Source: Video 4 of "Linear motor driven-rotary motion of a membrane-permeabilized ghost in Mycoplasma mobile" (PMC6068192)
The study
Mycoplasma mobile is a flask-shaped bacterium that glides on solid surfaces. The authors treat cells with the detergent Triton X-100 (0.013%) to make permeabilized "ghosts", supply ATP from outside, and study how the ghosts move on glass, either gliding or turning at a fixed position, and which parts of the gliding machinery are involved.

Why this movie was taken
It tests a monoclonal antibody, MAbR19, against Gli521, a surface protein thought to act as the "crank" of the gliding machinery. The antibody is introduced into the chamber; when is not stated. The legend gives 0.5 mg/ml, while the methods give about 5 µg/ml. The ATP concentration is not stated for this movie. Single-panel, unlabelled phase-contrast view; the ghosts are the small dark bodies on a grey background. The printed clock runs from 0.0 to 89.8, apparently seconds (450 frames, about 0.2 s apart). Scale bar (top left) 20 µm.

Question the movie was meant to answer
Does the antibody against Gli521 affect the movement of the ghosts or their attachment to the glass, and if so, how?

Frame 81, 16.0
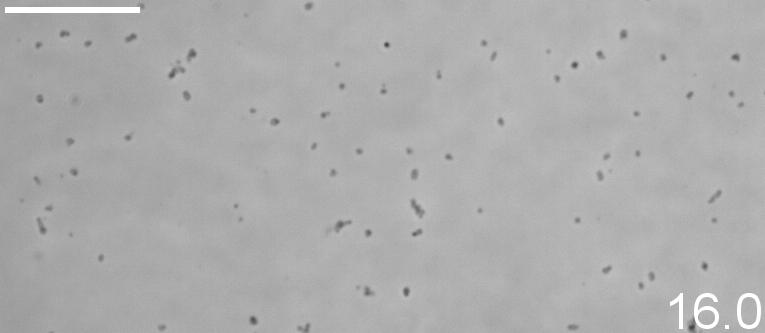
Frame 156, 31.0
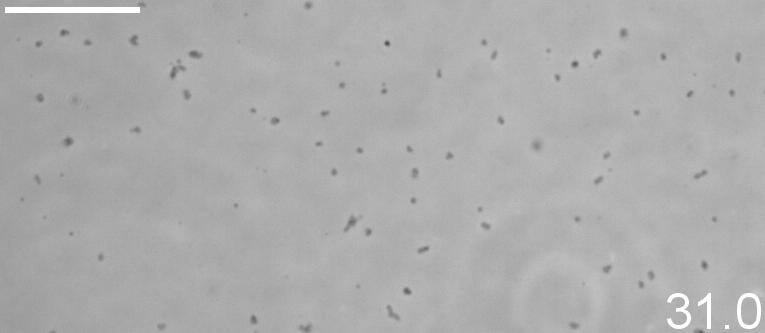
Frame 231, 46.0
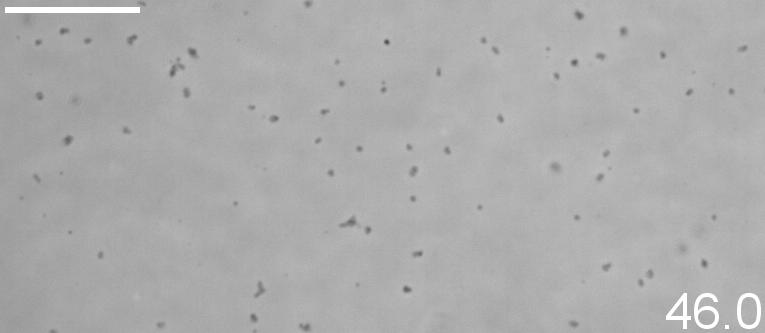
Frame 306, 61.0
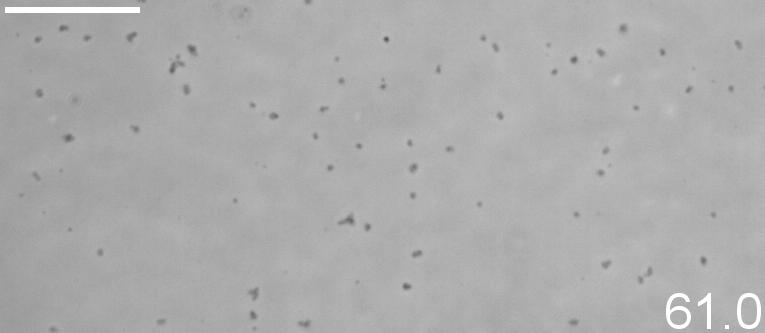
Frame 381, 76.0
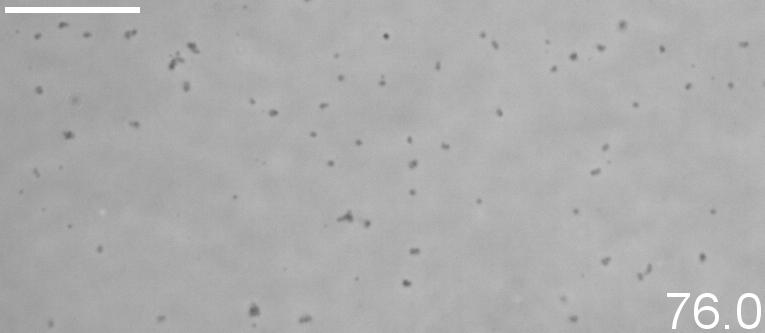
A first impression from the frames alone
Some idle ghosts start working with or after the flow that precedes general arrest. From my notes: the pair near the lower edge moved off when the flow began, the upper-left ghost started turning at about 30 s and made about five turns, and the one near the upper right edge started at about 32 s and made about four. Rotors already running were slowing over the same period. A simple inhibitor would not start idle machines. Inference: idle ghosts may be held by opposing or locked legs, and losing some of them could let the rest win before they too stop. Fresh ATP or mechanical loosening by the flow could also start them. The returning elongated body near the lower edge is not certainly the pair that left.

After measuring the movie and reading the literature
Stuck bacterial ghosts sometimes start turning, antibody-free too
Two still Mycoplasma ghosts began turning about 12 seconds or more after fluid was flushed in and before everything stopped, but two others in the same view had begun before the flush, so this movie gives no reason to credit the antibody or the flow.

Mycoplasma mobile ghosts were filmed while antibody against the crank protein Gli521 was flushed in. The first reader saw idle ghosts begin working during or after the flow and suggested that the antibody frees them from opposing legs. The test that would decide this, a matched flush without antibody, does not exist among the paper's movies, so the cause is untested.

The turning is real in two of the three examples. After drift correction, the upper-left ghost has no net turn for 30 s, starts between two consecutive frames, makes about 5.3 turns while slowing from 0.46 to 0.20 Hz, and stops. The upper-right one makes about 4.3 halting turns and stops near 73 s. Both tracked rotors slow over the same period.

Only one of the three was a single idle ghost, however. The upper-right object was a compound; one body peeled off as flow and defocus began, and the survivor later turned. The pair was already changing shape before it was shifted, lifted and opened into a chain.

The first reader also missed a baseline. Among 56 quiet sites, two start before the flow; among 58, three start afterwards, one of them a restart. The pre-flow starters are (314,136), turning from about frame 76, and (601,173), from about frame 68; nothing is seen to touch them. Figure 2b likewise shows antibody-free ghosts pausing and resuming.

Several results weaken this reading. (601,173) was wobbling, not strictly still, before it started. (314,136) made only about 1.7 turns, fewer than the post-flow ghosts. The untreated movie and the sialyllactose movie show no clean start. The after-to-before rate ratio is 0.61-0.94 with a 95% interval of about 0.04-11, so there is no visible excess but also almost no power to find one.

The best explanation is stop-and-go behaviour of ghosts held by several bonds, with some anchors lost in the exchange (about 65%). That the upper-left body was pinned and then released is inferred from its abrupt start and its circling around the other end. Fresh ATP is not favoured, because both tracked rotors slow, though antibody could mask a gain. Passive turning by flow is unlikely for four or five turns one way.

The paper says only that ghosts stopped suddenly without detaching. None of its four figures plots antibody data, nor does the supplement's text. Work on leg drag and multi-bond detachment fits this picture; the 2009 antibody paper could not be opened. This is a small true detail with an ordinary likely cause.

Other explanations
1. Antibody releases opposing or locked legs so the rest win, then all stop (about 10%). For: upper-left and upper-right start while 2 of 2 rotors slow, run longer than the pre-flow (314,136), then stop. Against: 2 starts occur without antibody; no visible excess after; the paper states MAbR19 stops ghosts without detachment. Untested: antibody arrival time, control antibody.
2. Fresh ATP in the infused buffer (about 10%). For: the buffer contains ATP. Against: 2 of 2 tracked rotors slow at the time, though antibody could mask a gain; ATP-regenerating system present. ATP level not stated.
3. Passive turning by flow (about 5%). Against: 4-5 turns in one sense with still neighbours. For: the pair's downward shift may be partly passive.
4. Collision starting upper-left (about 5%). No touching body seen in frames 147-153; bright particle only at 157; out-of-focus contact cannot be excluded.
5. Drift or focus artefact (about 2%). Motion persists in sharp registered frames; blur at 91-113 does hide exact onsets for the pair and upper-right.

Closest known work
Nearest opened: PMC6068192: same movie; reports stopping, and plots pauses and resumption in antibody-free ghosts (Fig 2b). What is left as new is only the unreported detail that a few quiet ghosts start in this movie, before and after the flush.
PMC4937208 (passages): multi-leg binding, drag, stepwise detachment; says antibodies to surface proteins can modify binding; no ghost starts.
PMC6935860 (passages): feet drag before detaching; ATP needed for release; no ghost starts under antibody.
PMC9282661 (passages): flow reorients, stalls or detaches intact gliding mycoplasmas; no tethered ghosts.
PMC2648381 (2009 inhibitory antibodies) is not in the open collection and was not checked.

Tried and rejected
First registration call failed and was redone. First 'pair' crop was centred on the wrong object and redone. Activity map polluted by gliders and defocus, so hits were checked by eye; a second automatic screen restricted to quiet sites gave the same starters plus two attributed to passers. Its later window (216-300) also flags (448,151), which wobbles throughout, and (576,215), not examined. Principal-axis turn counts for (601,173) are aliased; only its start time is used. (414,166) moves at frames 305-370 without a sustained turn.

